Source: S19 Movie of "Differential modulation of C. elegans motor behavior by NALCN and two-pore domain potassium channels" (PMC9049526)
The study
The authors make loss-of-function (lf) and presumptive gain-of-function (gf) mutations in genes for two-pore domain potassium channels (twk genes), combine them, and compare the worms' body curvature and their forward and backward movement after touch.

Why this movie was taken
It shows a double mutant, twk-2(gf); twk-40(lf), made to test how the two genes interact. The gf change (I208N in TWK-2a) was designed to make the channel overactive; the lf mutation removes TWK-40 function. The file is labelled 'Forward'; a paired movie is labelled 'Backward'. In the paper's forward assay, a young adult on an agar plate with a thin bacterial lawn is touched gently on the tail with a worm pick. The large dark object at upper left in the first frame is not labelled; it may be the pick. Single panel, plain light microscopy, no fluorescent marker. No clock or scale bar; frame interval not given.

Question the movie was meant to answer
How does this double mutant move, in which direction and with what body shape, when prompted to go forward?

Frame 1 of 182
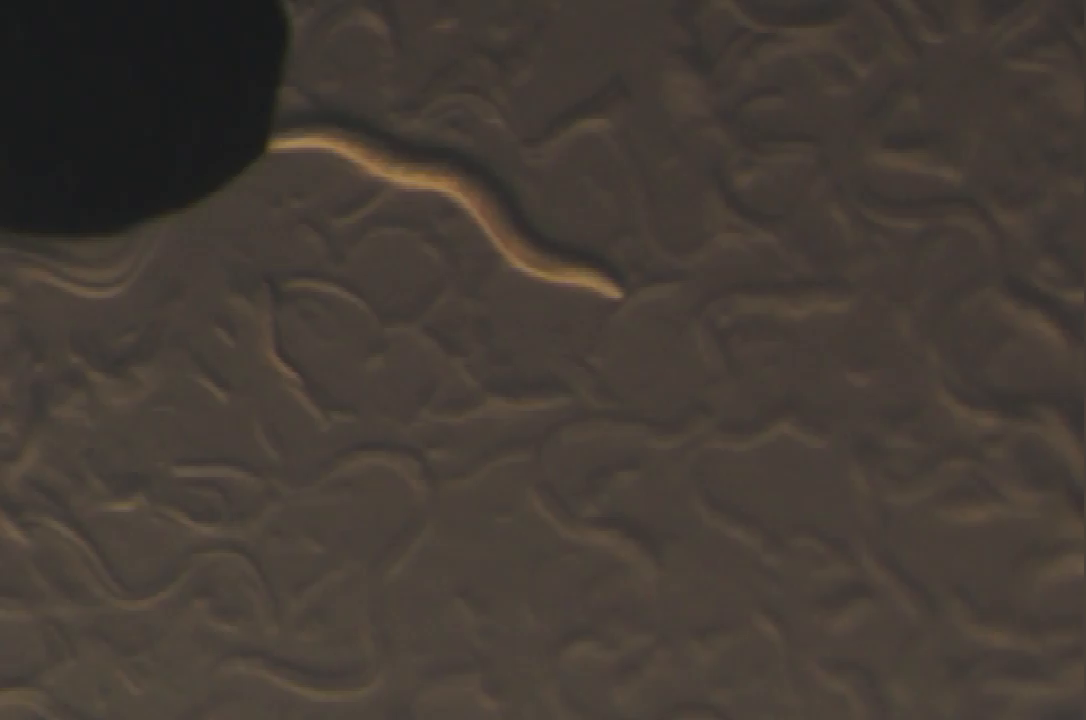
The worm's motor system turns a touch into travel by passing bends along the body. In work on wild-type worms, gentle tail touch excites the PLM touch neurons, which bias the circuit toward the AVB and PVC interneurons. B-type motor neurons then contract body-wall muscle on one side while GABAergic D neurons relax the other, and bends running from head to tail push the worm forward. AVA and the A-type motor neurons drive reversal.

Two-pore potassium channels leak K+ outward and hold these cells near rest. Overactive TWK-2 should quiet the cells that express it, whereas loss of TWK-40 should make its cells more excitable, so the double mutant tests which effect prevails and where.

At this moment the body holds a few shallow, alternating bends, so dorsal and ventral muscles are contracting unequally along its length and the animal is neither tightly coiled nor straight and limp. One end meets or lies beneath the dark object, probably the pick; given the assay, that end is probably the tail, but the head cannot be identified with confidence. Curved tracks in the lawn record earlier crawling, by this worm or others. A single posture cannot show whether bends are propagating, or in which direction.

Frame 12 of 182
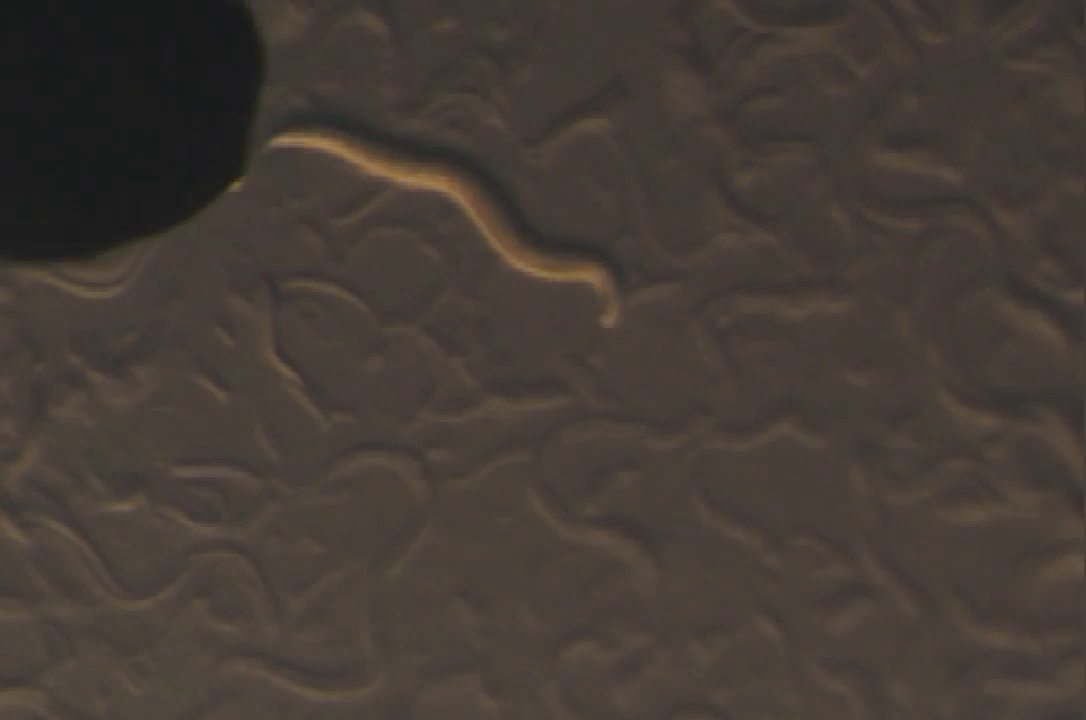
The worm makes its first active movement: muscles at the end farthest from the dark object contract on one side, folding the tip almost at right angles to the body behind it. The bend is confined to the front while the trunk bends stay essentially in place, so it is the worm's own contraction rather than a passive push. Frames 1 to 11 repeat one held image and the bend is already complete at frame 12, so neither the stillness before it nor the speed of the contraction can be judged.

The object has shifted away, which fits a pick leaving after touch and makes the bending end probably the head. In wild-type worms, head and neck motor neurons such as SMD and RMD drive such bends, which can steer the animal or start a forward wave. Here the bend suggests that head motor output survives overactive TWK-2, but a response to touch cannot be separated from spontaneous bending. The trunk has not visibly advanced, so propagation through the B-type motor neurons remains untested.

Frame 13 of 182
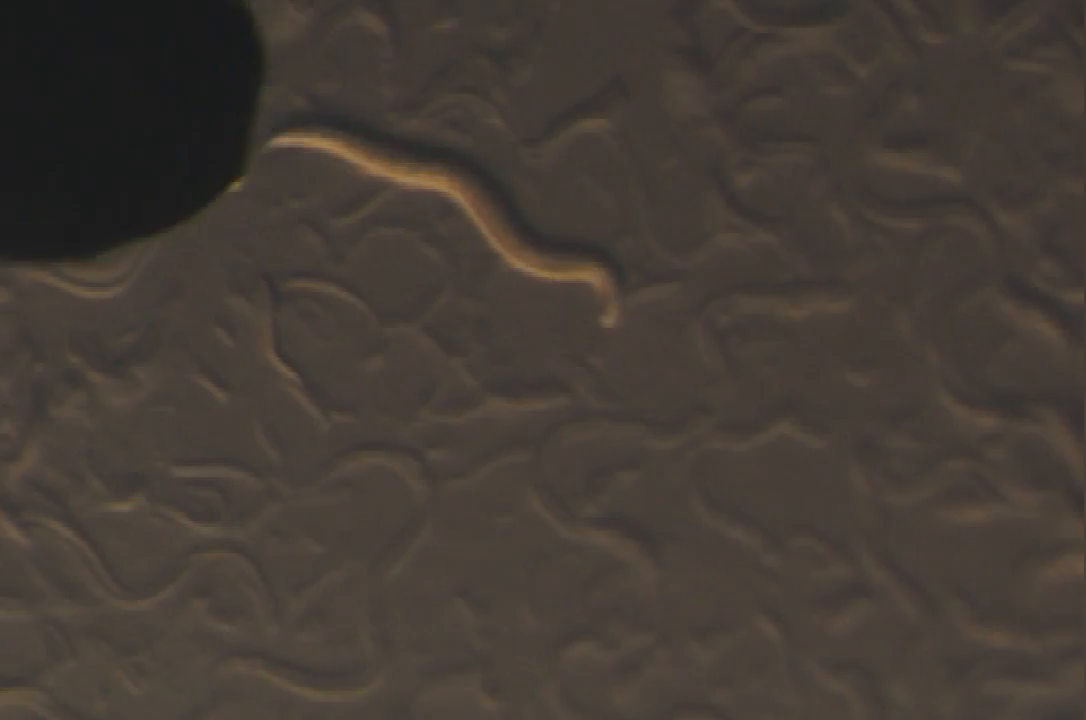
The worm did not visibly change over this single frame. The probable head keeps its sharp bend, and the trunk's shallow bends stay in place against the old tracks in the lawn, with no advance or retreat.

The bend has therefore neither relaxed nor begun to travel into the body. In other work, C. elegans motor neurons release transmitter in a graded way, so neck muscle on one side could be held contracted by steady input. The stillness cannot be read as a block of wave propagation by overactive TWK-2, because one frame of unknown duration may be too short for a wave to move, and the image may simply be repeated. Whether the trunk follows the head remains open.

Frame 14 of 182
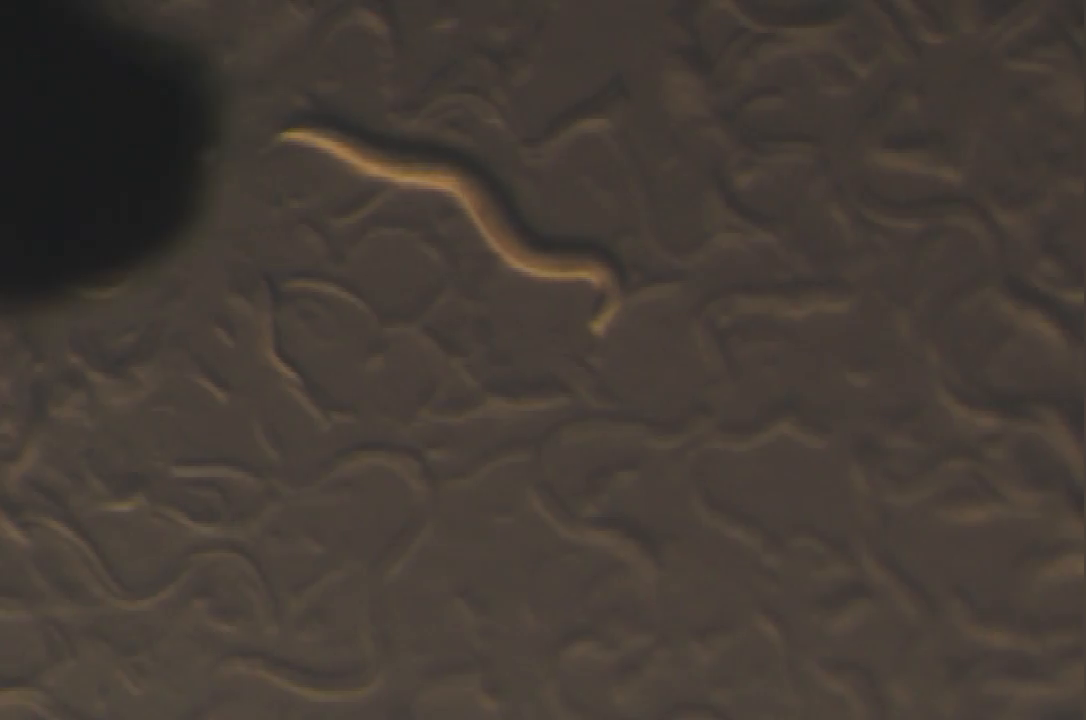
The worm probably starts to move forward here. As the dark object lifts off and blurs, the probable tail draws in slightly, away from it, while the probable head pushes a little farther and curls more tightly past its right-angle bend. Both ends shift in the same sense along the body, which fits a small headward advance better than simple shortening. The object withdraws the opposite way, so it is unlikely to be dragging the tail.

The trunk bends stay almost fixed against the lawn. In wild-type crawling on agar, bends travel tailward through the body about as fast as the body advances, so they look nearly stationary on the surface, and fixed trunk bends do not exclude a travelling wave. B-type motor neurons may thus be passing bends tailward despite overactive TWK-2, but one small step does not show sustained propagation. The deeper head bend suggests continuing one-sided neck muscle contraction.

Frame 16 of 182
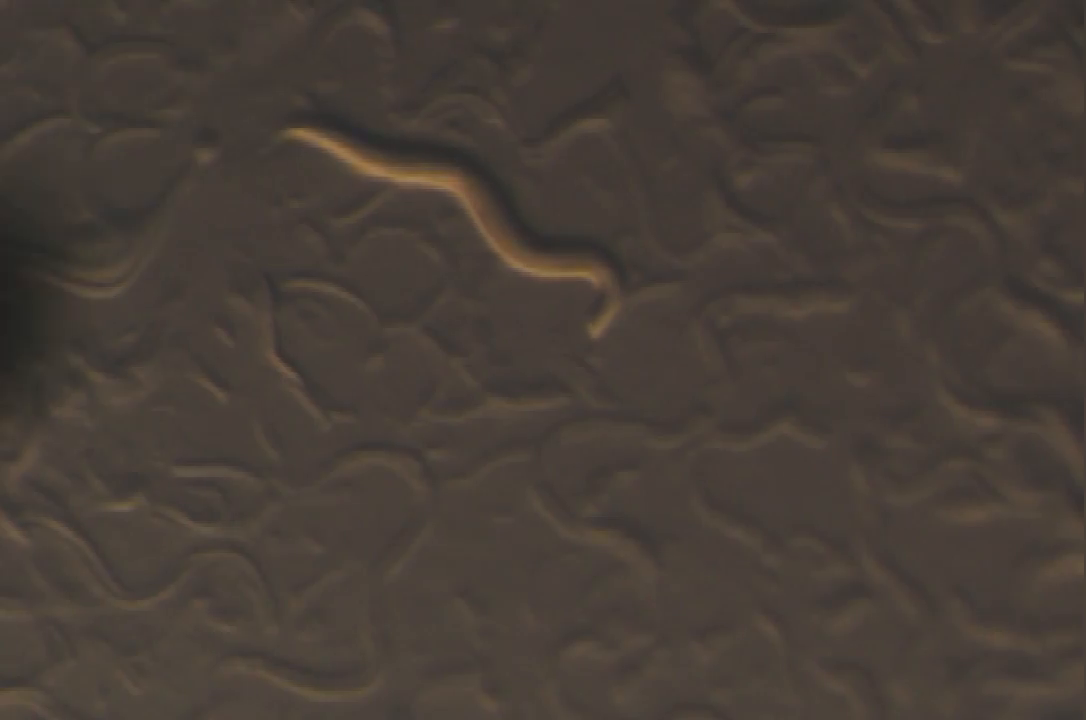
The worm continues its headward advance now that the object has almost left the field. The probable tail draws in by about two hundredths of a body length and the probable head slides slightly farther along its curled path, while marks in the lawn stay still, so the shift belongs to the worm. With the object well clear of the body, a direct push is unlikely, and the advance probably comes from the worm's own muscles. If this is the touch response, forward drive is outlasting contact, as it does in wild-type worms, where PLM activation triggers a run.

The tail end also turns more to one side of its former line, so posterior muscle is probably bending the tail as well as the front driving ahead. The trunk keeps its shallow bends, and the neck stays sharply bent with no new counter-bend at the head. Head and neck motor output is therefore probably holding one side contracted, rather than alternating yet. The interval is too short and untimed to call the worm sluggish. No reversal is visible.

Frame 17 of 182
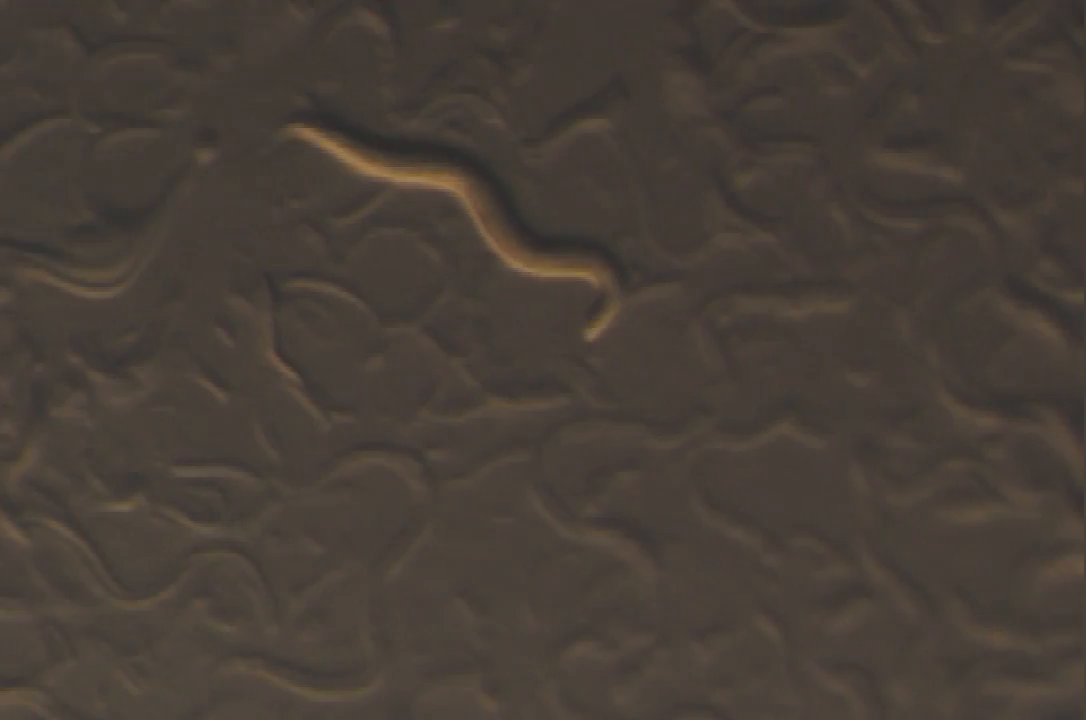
The worm keeps moving headward, now with the object entirely out of view, so muscle activity rather than contact is the likely source of the movement. The probable tail tip draws in and the probable head tip slides farther, each by about one hundredth of a body length, while the lawn stays still. This is the third step in the same direction.

The sharp neck bend stays at nearly the same place on the lawn while the head beyond it reaches slightly farther. If the body is advancing, the bend must be shifting tailward along it, with more posterior muscle contracting as it enters the curve. In wild-type worms, B-type motor neurons sense bending of the body ahead and pass it back in this way (PMC5780042). That relay may therefore be working here despite overactive TWK-2, but the shift is too small to confirm it. No counter-bend or reversal appears, so rhythmic head alternation is still unseen.

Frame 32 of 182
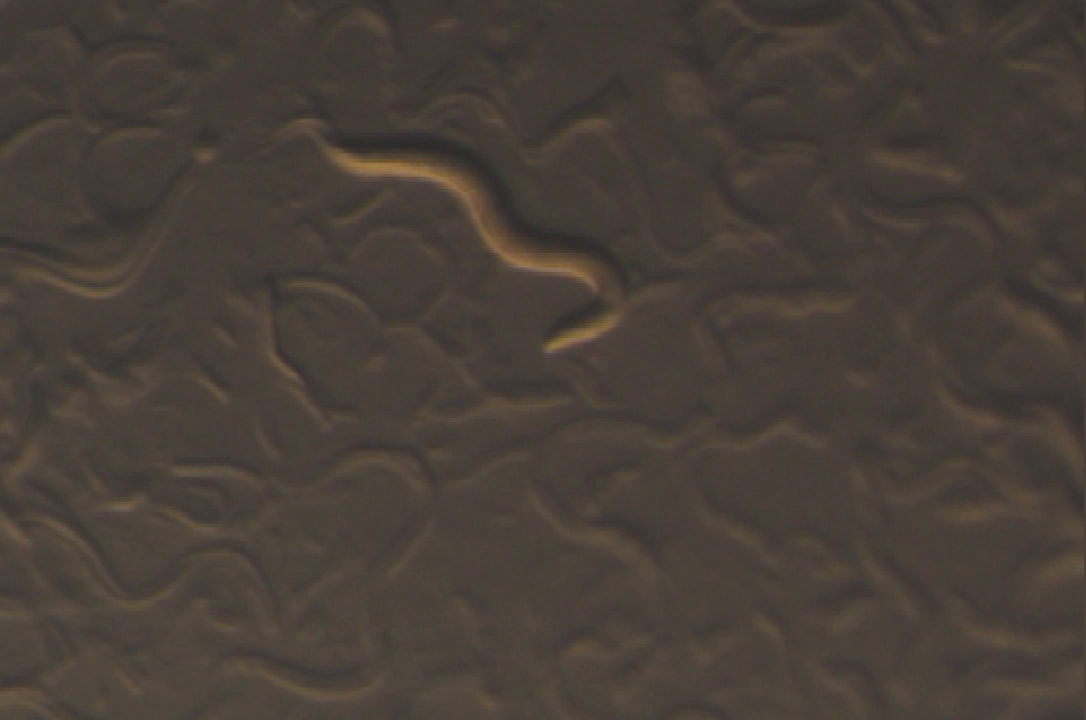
The worm is now clearly crawling forward: with the object gone, its probable head advances and its probable tail follows by a similar amount, about a tenth of a body length, leaving a faint furrow behind the tail. The trunk bends stay almost in place on the lawn while the body slides through them, so each lies about a tenth of a body length nearer the tail than at frame 17. This strengthens the earlier case that excitation is passing back through the B-type motor neurons, since muscle at each level must contract and relax in turn to keep the body on this path. Overactive TWK-2 has therefore not abolished forward propagation.

The neck bend also tightens, from about 125 to 140 degrees, as more body enters it, and the head sweeps farther to the same side without a counter-bend. Neck muscle on one side probably remains strongly driven. Other work shows TWK-40 setting the excitability of AVA (PMC11811770), so its loss might alter motor drive and deepen bends, but a normal steering turn would look similar. No reversal interrupts the advance.

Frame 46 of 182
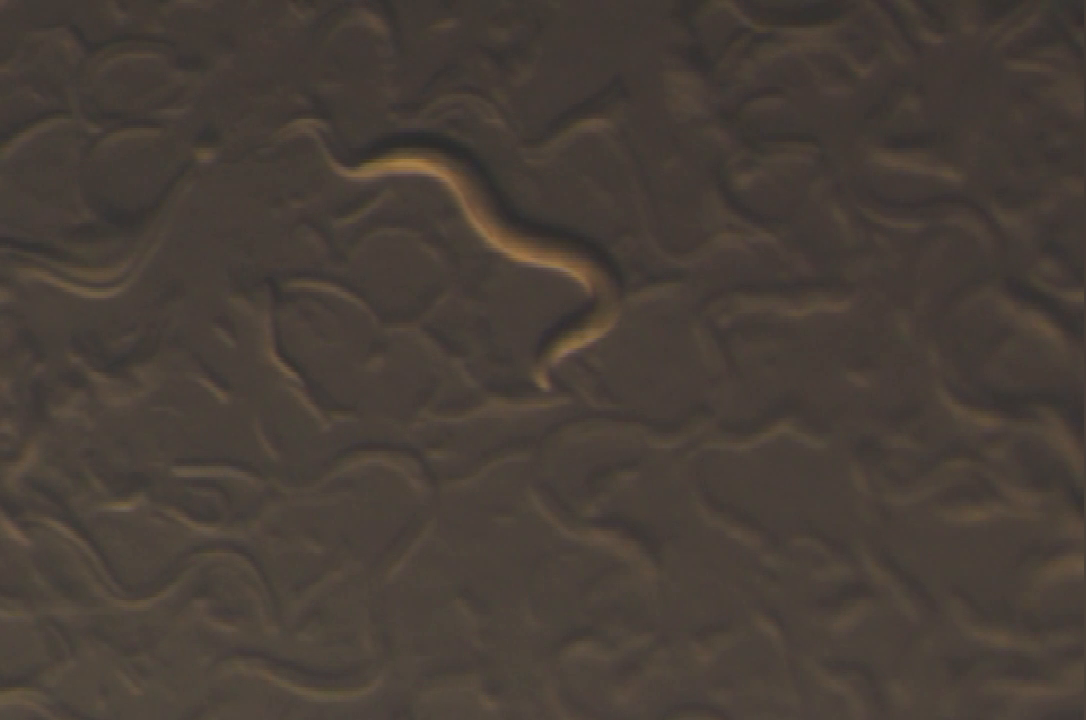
The worm's head now alternates: neck muscles switch sides, starting the next half-wave as the body keeps crawling forward. From about frame 37 the head tip hooks opposite to the neck bend, and this counter-bend deepens gradually to frame 46. Because new bends begin at this leading end, it is very likely the head.

The older neck bend holds its place on the lawn while more body slides through it, and the tail retreats along the body's own path by roughly another tenth of a body length, leaving a furrow. Successive muscle segments are therefore still taking over each bend in turn, as expected from B-type relay.

In wild-type worms, head motor neurons such as SMD and RMD help alternate the two sides. Neither overactive TWK-2 nor TWK-40 loss has locked this worm's head to one side, so the earlier one-sided bend was probably one phase of a slow or deep swing. Whether it is slower than wild type cannot be judged without timing.

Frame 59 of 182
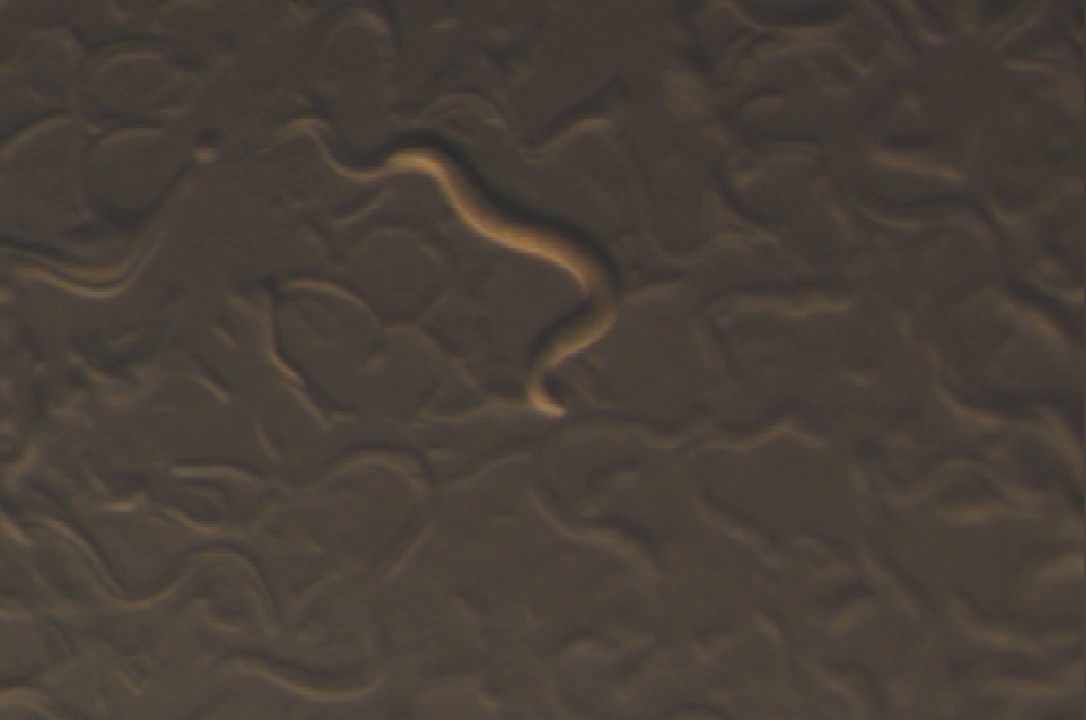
The worm completes its switch of sides at the head: neck muscle opposite the older bend now contracts strongly, carrying the next half-wave into a hook of about a right angle. The counter-bend deepens mainly after frame 53, while the tail withdraws steadily along the body's track by about another tenth of a body length. Forward drive therefore keeps a similar pace during the head swing, with no pause or reversal.

The older neck bend stays fixed on the lawn and now lies roughly a third of the way back, so more posterior muscles have taken over that contraction. This is the expected result of B-type relay. The two anterior bends are a little over a quarter of a body length apart, close to the half-wavelength reported for wild-type crawling, so overactive TWK-2 has not obviously distorted wave spacing. The sharp head hook could reflect extra excitability from TWK-40 loss, but a wild-type steering bend can look similar.

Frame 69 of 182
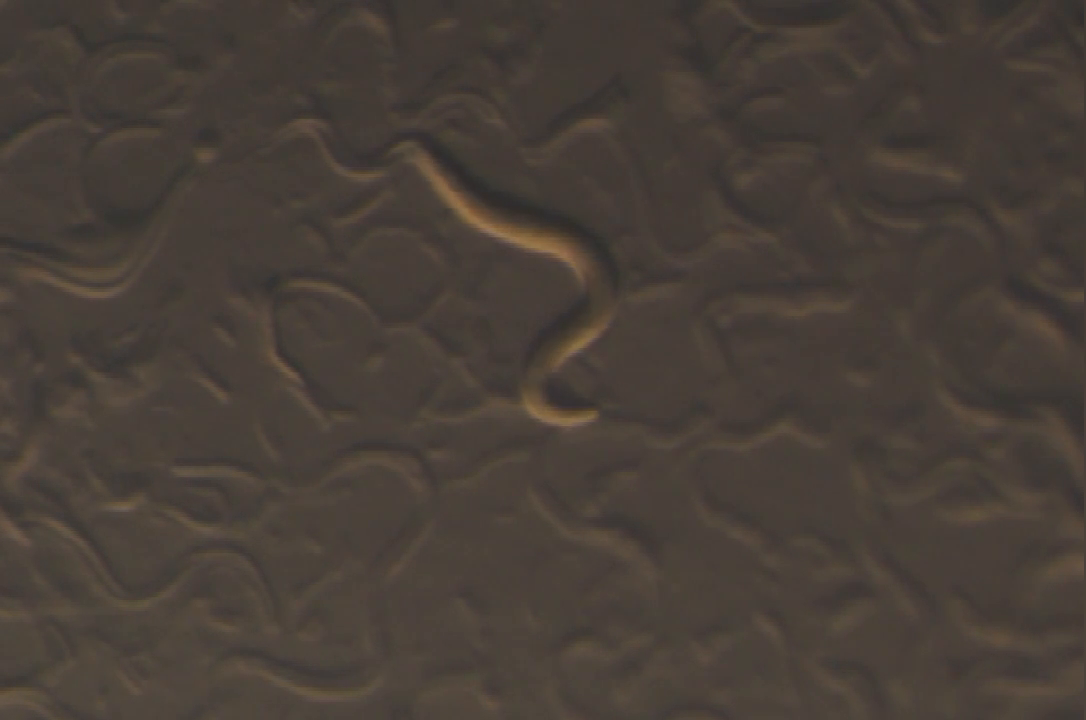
The worm carries a bend all the way off its tail while its head keeps building the next one, so the contraction pattern is shifting tailward along the whole body. The tail withdraws steadily by a little under a tenth of a body length, slides out of its last curve and straightens. The head advances by a similar amount, and the trunk bend, fixed on the lawn, now lies a little under halfway back.

The straightening fits posterior muscles relaxing on the formerly contracted side as B-type excitation gives way to D-neuron inhibition, though a tail passively following the furrow would look similar.

Neck muscles keep contracting on the newer side, and more body enters that bend, widening the hook into a U well past a right angle. No opposite head bend has begun. Such depth could reflect motor neurons made more excitable by TWK-40 loss, but a steering turn remains possible. No reversal interrupts the run, so any extra AVA excitability is not overriding forward drive here.

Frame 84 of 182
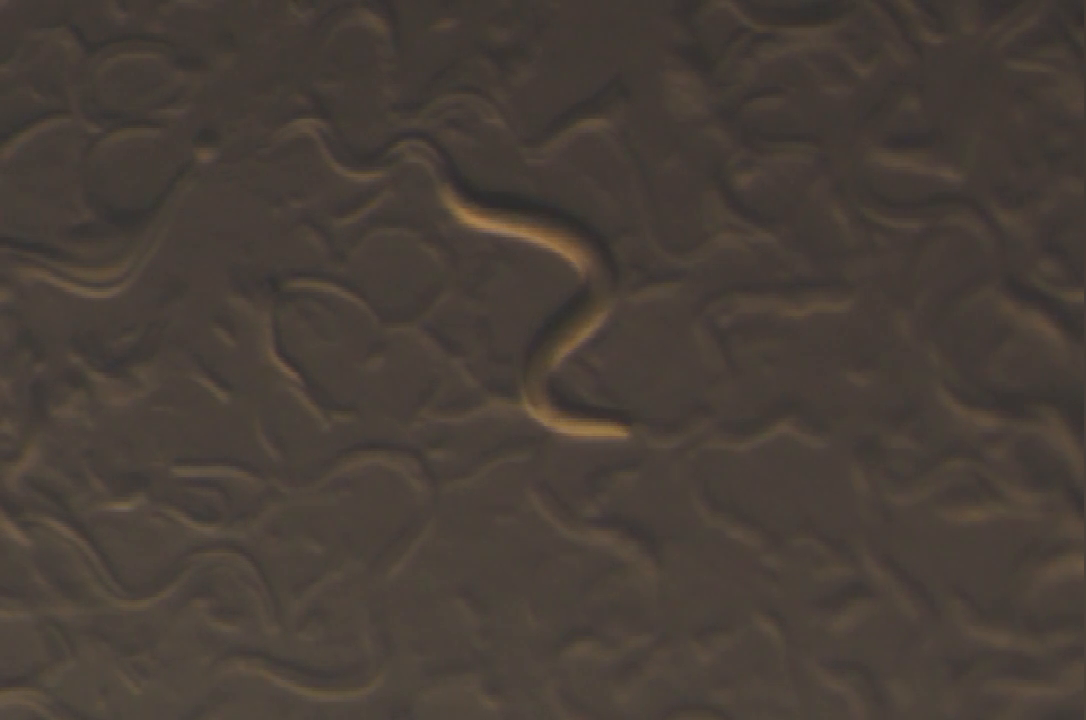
The worm's head ends its one-sided swing: the neck muscles that held the deep hook relax, and the opposite side probably starts to contract. The hook opens mainly between frames 71 and 74, when the tip swings outward, and the straightened head then extends ahead. This is probably another handover between head motor neurons of opposing sides, though only straightening is clear and no full counter-bend has formed.

Forward drive continues throughout. The tail withdraws by a little over a tenth of a body length along its furrow, and its straight tip now enters the next shallow bend, so posterior muscles are probably also switching sides. The neck bend stays fixed on the lawn and lies about a quarter of the way back, with the trunk bend just past halfway. That spacing, a little over a quarter of a body length, is close to what wild-type crawling shows.

Because the deep hook was released, sustained overexcitation from TWK-40 loss is a less likely explanation for it.

